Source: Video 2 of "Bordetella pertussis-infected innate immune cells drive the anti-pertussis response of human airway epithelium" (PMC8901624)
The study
The authors grow primary human bronchial/tracheal epithelial cells on porous membrane inserts with their upper (apical) side exposed to air for 6–8 weeks, giving a layered culture that includes ciliated and mucus-producing cells. They expose these cultures to live Bordetella pertussis, the whooping cough bacterium, and study how the epithelium responds.

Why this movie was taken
It is the uninfected control (mock, medium only), for comparison with a similar recording of an infected culture. It is a single grey brightfield panel with no fluorescent marker, so brightness reflects transmitted light and not a labelled molecule. Fluorescent beads on the culture surface were filmed in separate movies in another channel; whether beads were also present here is not stated. The movie has 149 frames; the printed clock runs from 0 to 7.991 s, about 0.054 s per frame. The scale bar is 100 µm. Donor and objective are not given.

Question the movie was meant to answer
Is there any motion at the surface of an uninfected culture, and if so, where in the field and of what kind?

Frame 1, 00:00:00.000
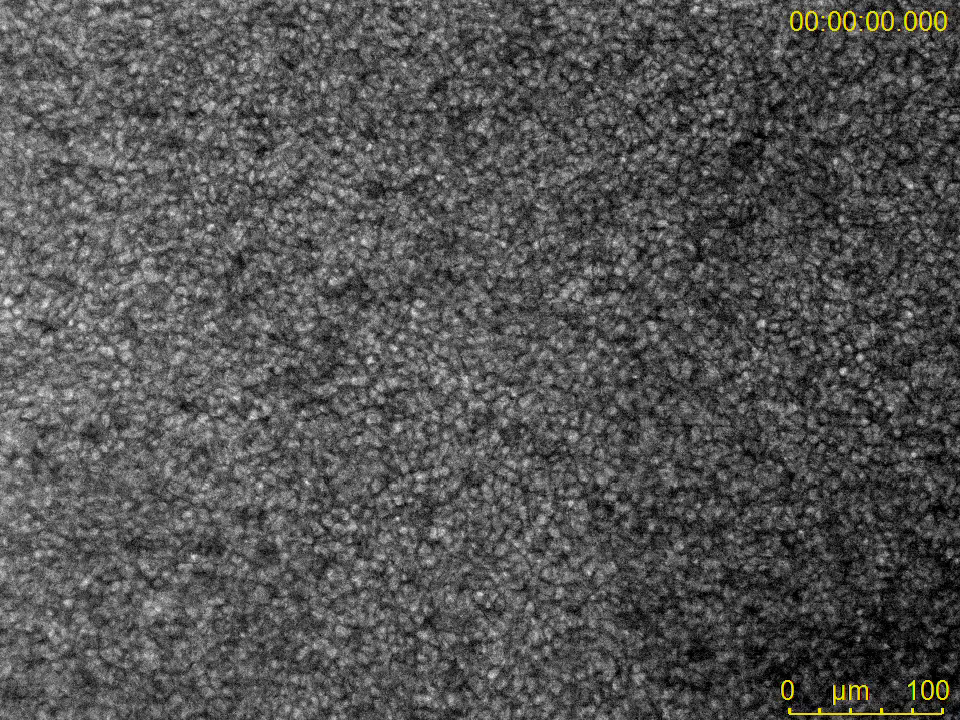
The airway epithelium is a self-cleaning barrier, rebuilt here from human bronchial/tracheal cells. Basal cells on the membrane renew the layer, secretory cells release mucins, and multiciliated cells each carry a few hundred motile cilia at the air-exposed face. In those cilia, axonemal dynein burns ATP to slide microtubule doublets, producing a whip-like stroke; published rates for human airway cells run from about 9 Hz (PMC7873972) to 18 Hz in bronchial cultures (PMC5799192). The cilia beat in a thin watery layer and push the mucus above it; in the airway this carries trapped microbes toward the throat. *B. pertussis* binds cilia and is known from other work to damage ciliated cells, so this mock culture should show how much surface motion a healthy layer has, and where.

At time zero the epithelium is confluent: closely packed rounded profiles, mostly about 6–10 µm across and so about the size of apical cell faces, fill the field without gaps or detached patches. The darker patches scattered among them could be differences in cell height, overlying mucus or focus. Single cilia are not resolved, and brightfield alone does not separate ciliated from secretory cells. One still cannot show beating; that will have to appear as rapid local flicker, and at about 19 frames per second its true frequency may be misread.

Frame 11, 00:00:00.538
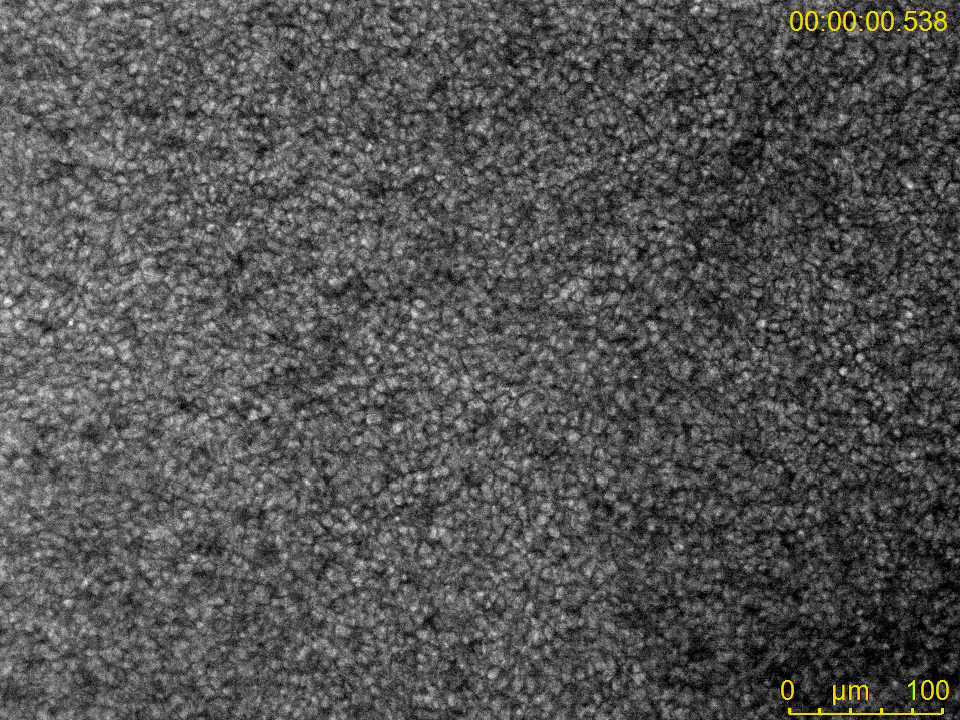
The ciliated surface is already carrying material across the field while the cells beneath keep their places. Most of the mosaic of cell profiles can be matched from start to finish, so the layer itself is neither crawling nor contracting.

In the better-lit half, a soft bright patch slides about 48 µm over these stationary profiles in half a second, roughly 85–90 µm/s. That is far too fast for cell migration and within the range of mucociliary transport in other airway cultures. It belongs to a small group: two rounded bodies side by side, about 18 µm apart, and a third about 30 µm behind. Each looks 10–15 µm across, and the three advance together without losing brightness. A separate body nearer mid-field moves the same way at almost the same speed, and fainter, more diffuse material in the dimmer half moves parallel to them but slower, near 60 µm/s.

Several bodies moving in parallel over fixed cells cannot be explained by neighbouring cells brightening in turn. I would guess shed cells, mucus clumps or tracer beads riding in cilia-driven mucus; nothing here identifies them. The material is being swept along by a shared current.

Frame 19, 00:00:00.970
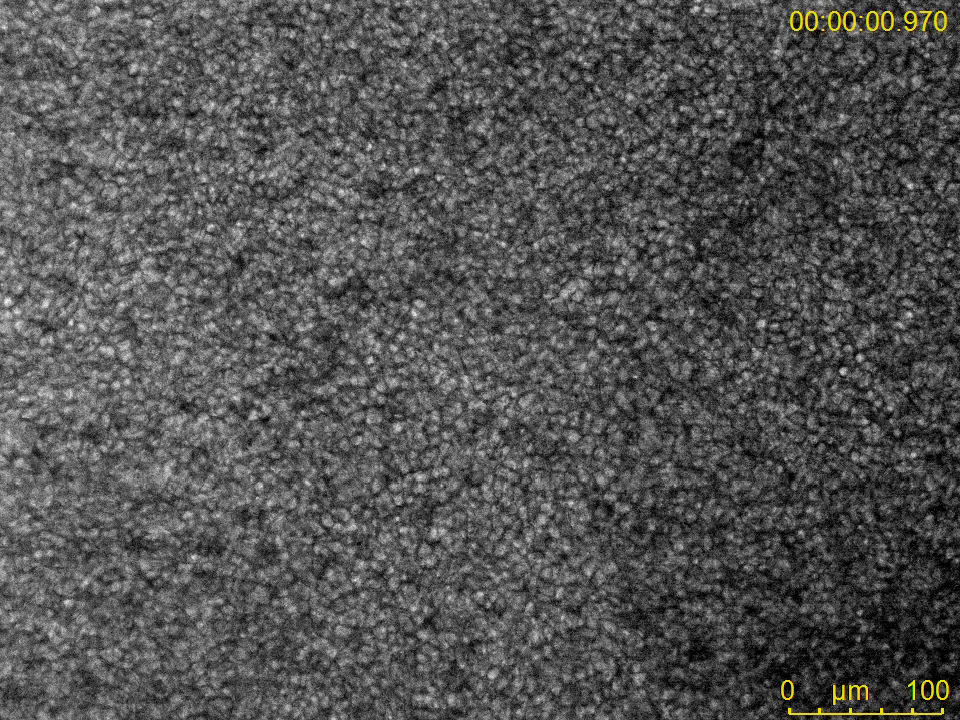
The epithelium stays anchored while the surface current runs steadily over it. Between 0.54 and 0.97 s the group of three bodies in the better-lit half moves on about 36 µm, still as a pair with a third behind. The separate body nearer mid-field covers a similar distance on its own parallel path. A further single body, which came in near the start, follows between the two paths and the field centre. In the dimmer half, diffuse patches strung along a faint filament drift the same way at about two thirds of that speed.

The bodies keep their spacing as they go, which suits objects embedded in one cohesive mucus layer, or carried in a smooth stream, better than separate cells flickering. In other cultures mucus behaves as a cohesive sheet moved by the cilia below (PMC5799192).

The texture of the stationary cells in the better-lit half is smeared mainly along one axis. Strokes blurred along a shared direction could do that, but static mucus or defocus could look similar. Transport is now visible; the strokes that power it are not resolved in these frames.

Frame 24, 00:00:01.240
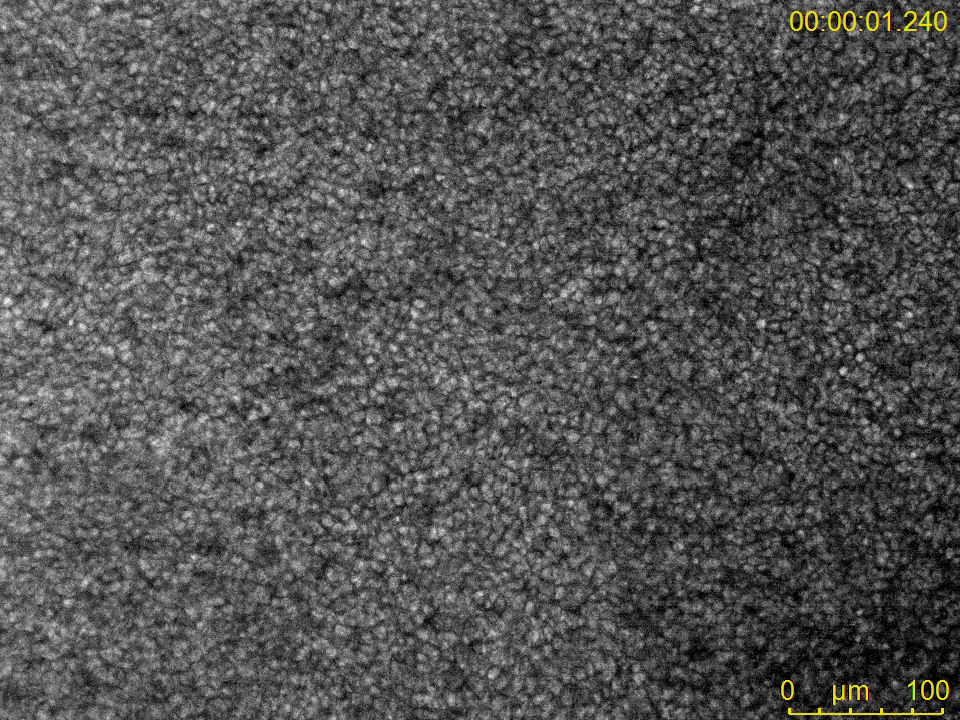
The ciliated surface keeps moving its load at an even pace. In the better-lit half, the leading pair of bodies shifts in one direction through these six frames, covering about 23 µm in 0.27 s, and the third body follows at the same distance behind. That is 84 µm/s, the same speed as over the first second. Neighbouring cell profiles and dark gaps hold their places, so tissue drift cannot explain it.

Constancy matters here. Cilia firing in sequence on adjacent cells could make brightness appear to travel for a few frames, but it should not keep one speed, one heading and one spacing for more than a second across ground with different cells. Transport of mucus and the bodies in it is the better reading.

Material in the dimmer half also moves the same way, at about 60 µm/s, so the current is not confined to this spot. It is faster on the better-lit side, which could mean that the cilia there push harder or that the mucus is freer to slide.

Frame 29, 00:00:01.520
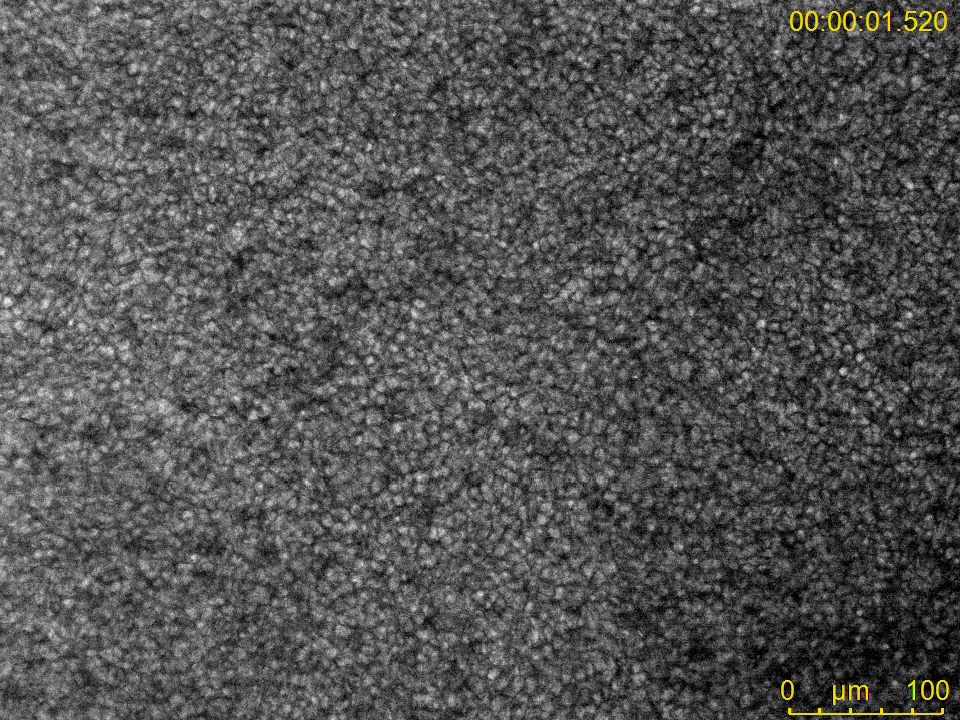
The epithelium continues to pass material over an anchored layer, and more of it is arriving. In the better-lit half the pair and its follower move about 24 µm across fixed cell profiles in 0.28 s, with no pause beyond the few micrometres by which a soft-edged body can be located. A new, paired body enters the field behind the single body nearer mid-field at about 1.3 s and takes up nearly the same line.

The group keeps its outline: two bodies abreast and one behind, 30 µm apart. Apparent gathering and spreading comes largely from the mosaic underneath, because a translucent body looks compact over bright cells and diffuse over dark ones. A fixed arrangement argues against loose mucus being stretched and fits compact bodies held in a coherent layer.

Bodies following one another along the same line suggest a standing stream, driven by cilia that hold their stroke direction, and not a single passing disturbance. The bodies report that stream only where they happen to lie.

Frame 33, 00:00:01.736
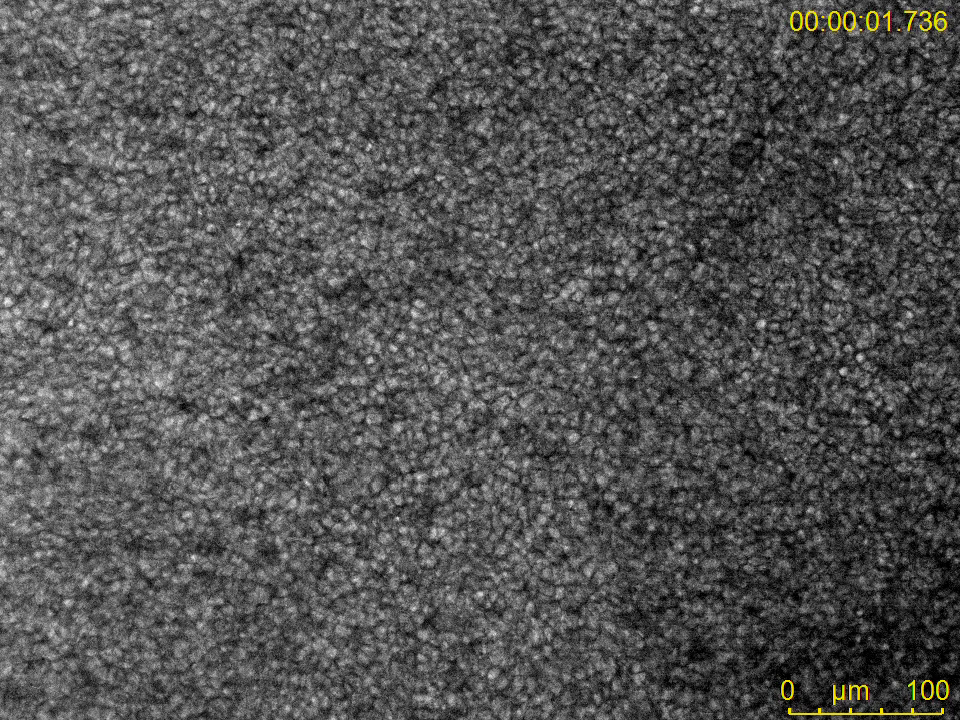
The surface current carries the same bodies onward at an unchanged rate. The group in the better-lit half advances about 18 µm in 0.22 s past a dark gap that does not move. Progress is even from frame to frame, so nothing suggests that the bodies are tethered or tugged back and forth. A freely carried load in steady flow should travel in just this way.

Four separate items in or beside the better-lit half, the group, two single bodies and the newly arrived pair, now move in parallel at 79–85 µm/s, with the ones nearer mid-field slightly slower. Across the dimmer half the diffuse train moves at about 60 µm/s. This gradual fall across the field fits one broad stream with a sideways velocity gradient, such as part of a wide swirl or a layer dragging against slower mucus. These few lines cannot tell the two apart.

Beneath them the cells show only faint in-place flicker to the eye.

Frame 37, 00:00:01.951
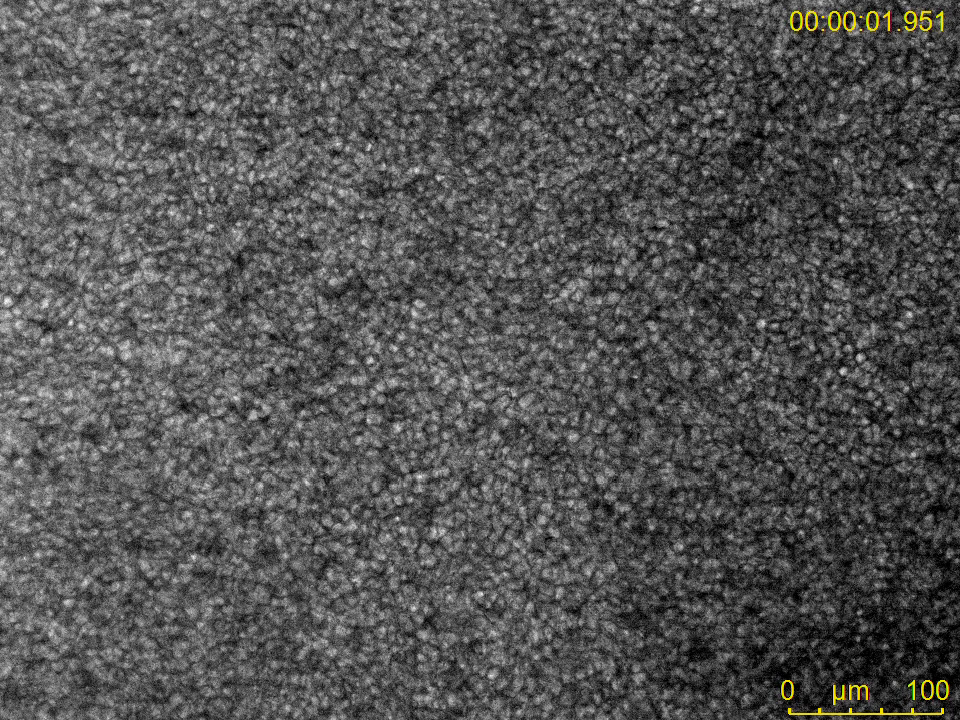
The ciliated surface moves its load another 18 µm in 0.22 s while the epithelium stays anchored. The leading pair passes the unmoved dark gap, and the cell profiles it leaves behind reappear unchanged. The pair does not fade as it goes: allowing for the cells beneath, its contrast is about what it was at the start, so it is neither being stretched nor lifting out of focus.

The likely engine also shows itself over these first two seconds, although no single frame reveals it. In the middle of the field, small spots about one cell across brighten and dim rhythmically in place, with an apparent rate of 7–9 Hz. Rhythm fixed to single cells is what tufts of beating cilia would produce; random noise would favour no rate. At this frame rate a true 10–11 Hz would also appear as 7.5–8.5 Hz, so the number is ambiguous.

The field therefore holds two kinds of motion at once: in-place beating, and a directed stream above it.

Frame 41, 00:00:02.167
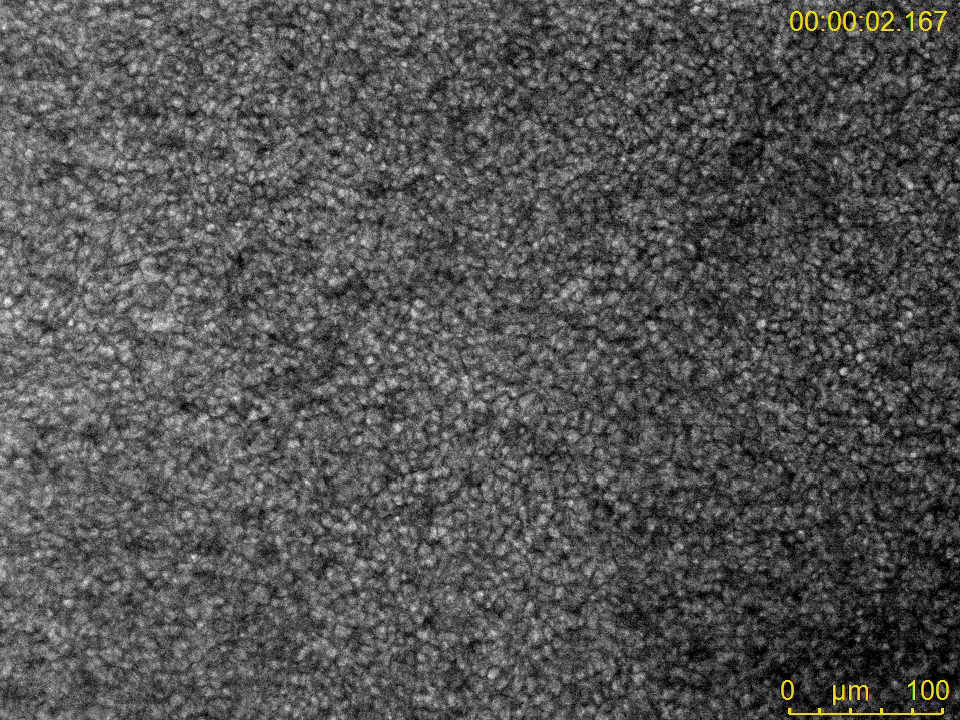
The leading pair of bodies, carried by the ciliary stream, reaches the edge of a broad rounded profile about 20 µm across that belongs to the fixed surface. It covers about 20 µm in these 0.22 s, at the same speed as before. Its contrast is less distinct partway, over a bright stretch of cells, and it looks compact again against the darker rim of the profile, but the track is unbroken. The third body follows 30 µm behind.

The regathering is thus an effect of what lies beneath the bodies. It gives no support to mucus refolding or to neighbouring ciliated cells lighting in turn, because one straight, constant-speed path accounts for every position.

Elsewhere the single bodies nearer mid-field and the diffuse train in the dimmer half keep moving in parallel, so the current is shared across the field. The dark gaps and cell profiles hold still beneath it.

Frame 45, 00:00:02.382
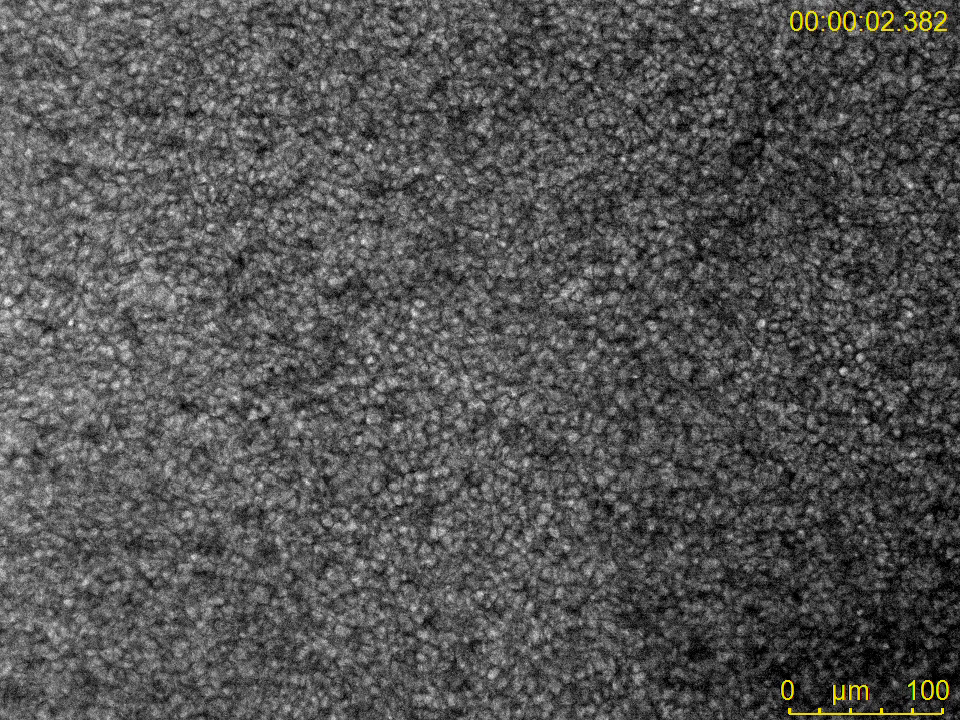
The ciliary stream carries the leading pair over the broad rounded profile, which stays where it was. The pair moves about 17 µm in 0.22 s and by 2.382 s lies on top of the profile, so the formerly darker centre looks filled. The profile's outline does not shift or change size. It is probably a feature of the cell layer, such as one large cell or a ring of cells, and its brightening comes from the load passing above it.

The third body is still upstream, about 30 µm behind. Since the spacing between the bodies stays fixed to within 2 µm, they are moving as one, as objects set in a cohesive mucus layer would. Brightness weakening in one place and strengthening next door is just what translation at constant speed looks like when sampled every 4–5 µm.

Fixed pinpoints among the cells remain in place, which shows that the epithelium is not moving with the stream.

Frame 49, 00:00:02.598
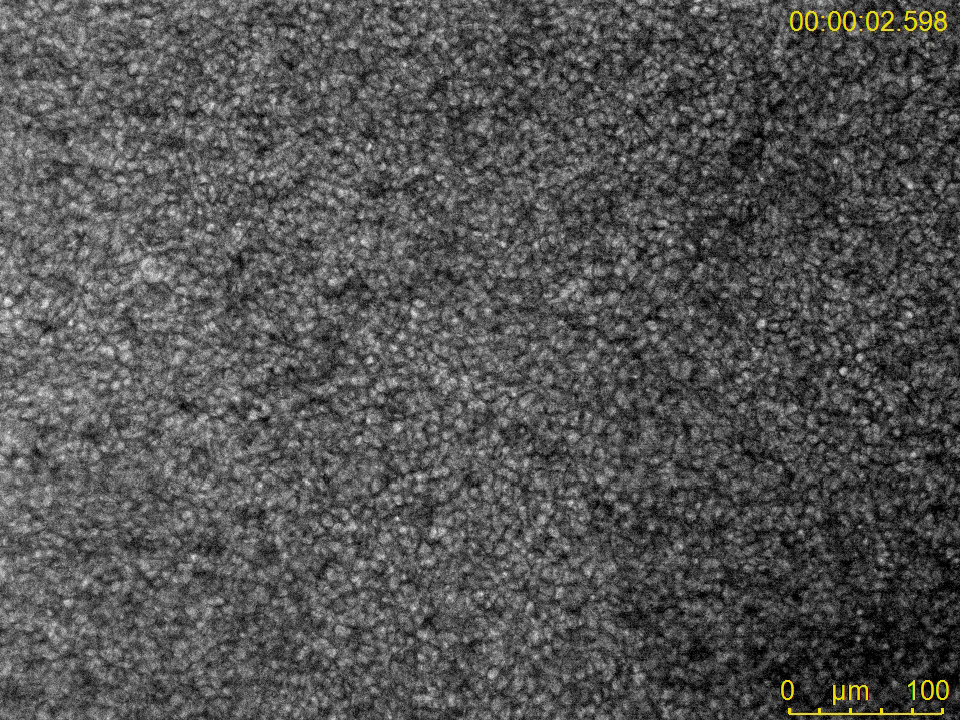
The surface stream carries the leading pair off the broad rounded profile and onward, clearing the site. It moves about 16 µm in these 0.22 s. Midway it overlaps the profile's far rim and looks like an uneven arc, and then it appears as a compact spot just beyond. The profile's centre turns dark again because nothing now lies above it. At the same time the third body, 30 µm behind, arrives at the near edge.

The material has therefore left the place where it was two tenths of a second ago, as a particle in steady flow should. Nothing is being rocked in place, and the sequence of filling and emptying over the profile is a passage and not a rhythm. The surrounding cells and the dark gap keep their positions, so the layer only provides the propulsion.

The other bodies keep pace on parallel paths, so clearance is visible at more than this one site.

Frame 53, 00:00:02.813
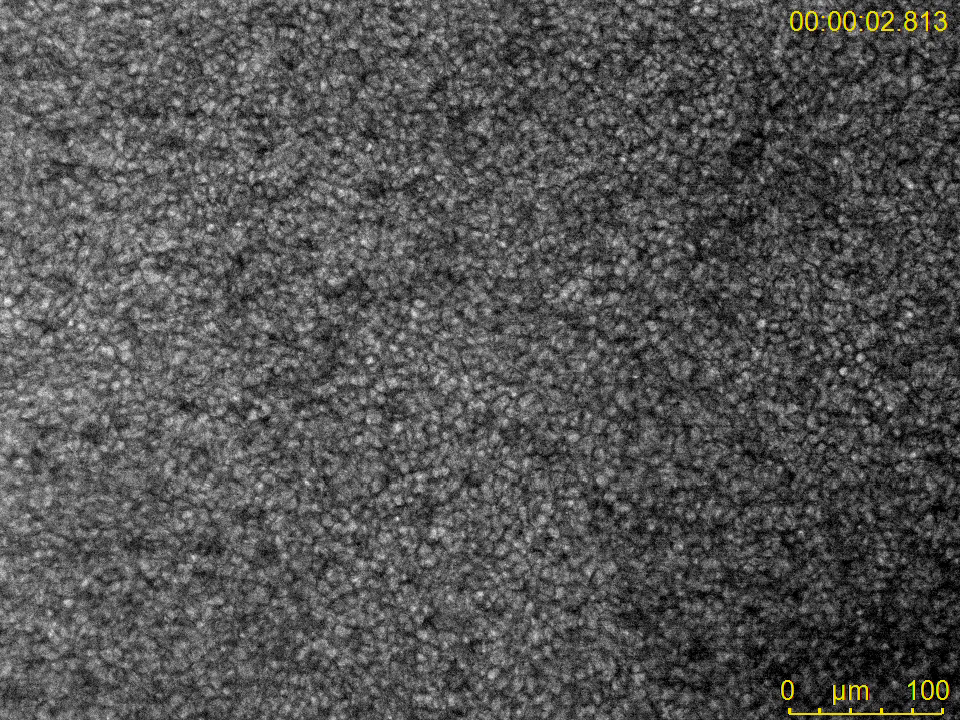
The third body of the group now crosses the broad rounded profile, carried along the path the leading pair has just taken. The pair has moved on another 18 µm. Brightness over and beside the profile returns because a second load has arrived, trailing by 30 µm, which at 84 µm/s is a delay of 0.36 s. The return is therefore neither a rebound of tethered mucus nor a beat of any kind.

Two loads passing over the same cells along one line, one after the other, is good evidence for a steady direction. In this culture the ciliated cells evidently agree on a stroke direction well enough to keep mucus moving straight for hundreds of micrometres. The dark gaps and the profile itself hold their places.

In the dimmer half the diffuse patches and the filament linking them continue to drift the same way, more slowly. They look like a stretched mucus strand, though that is a guess from their shape.

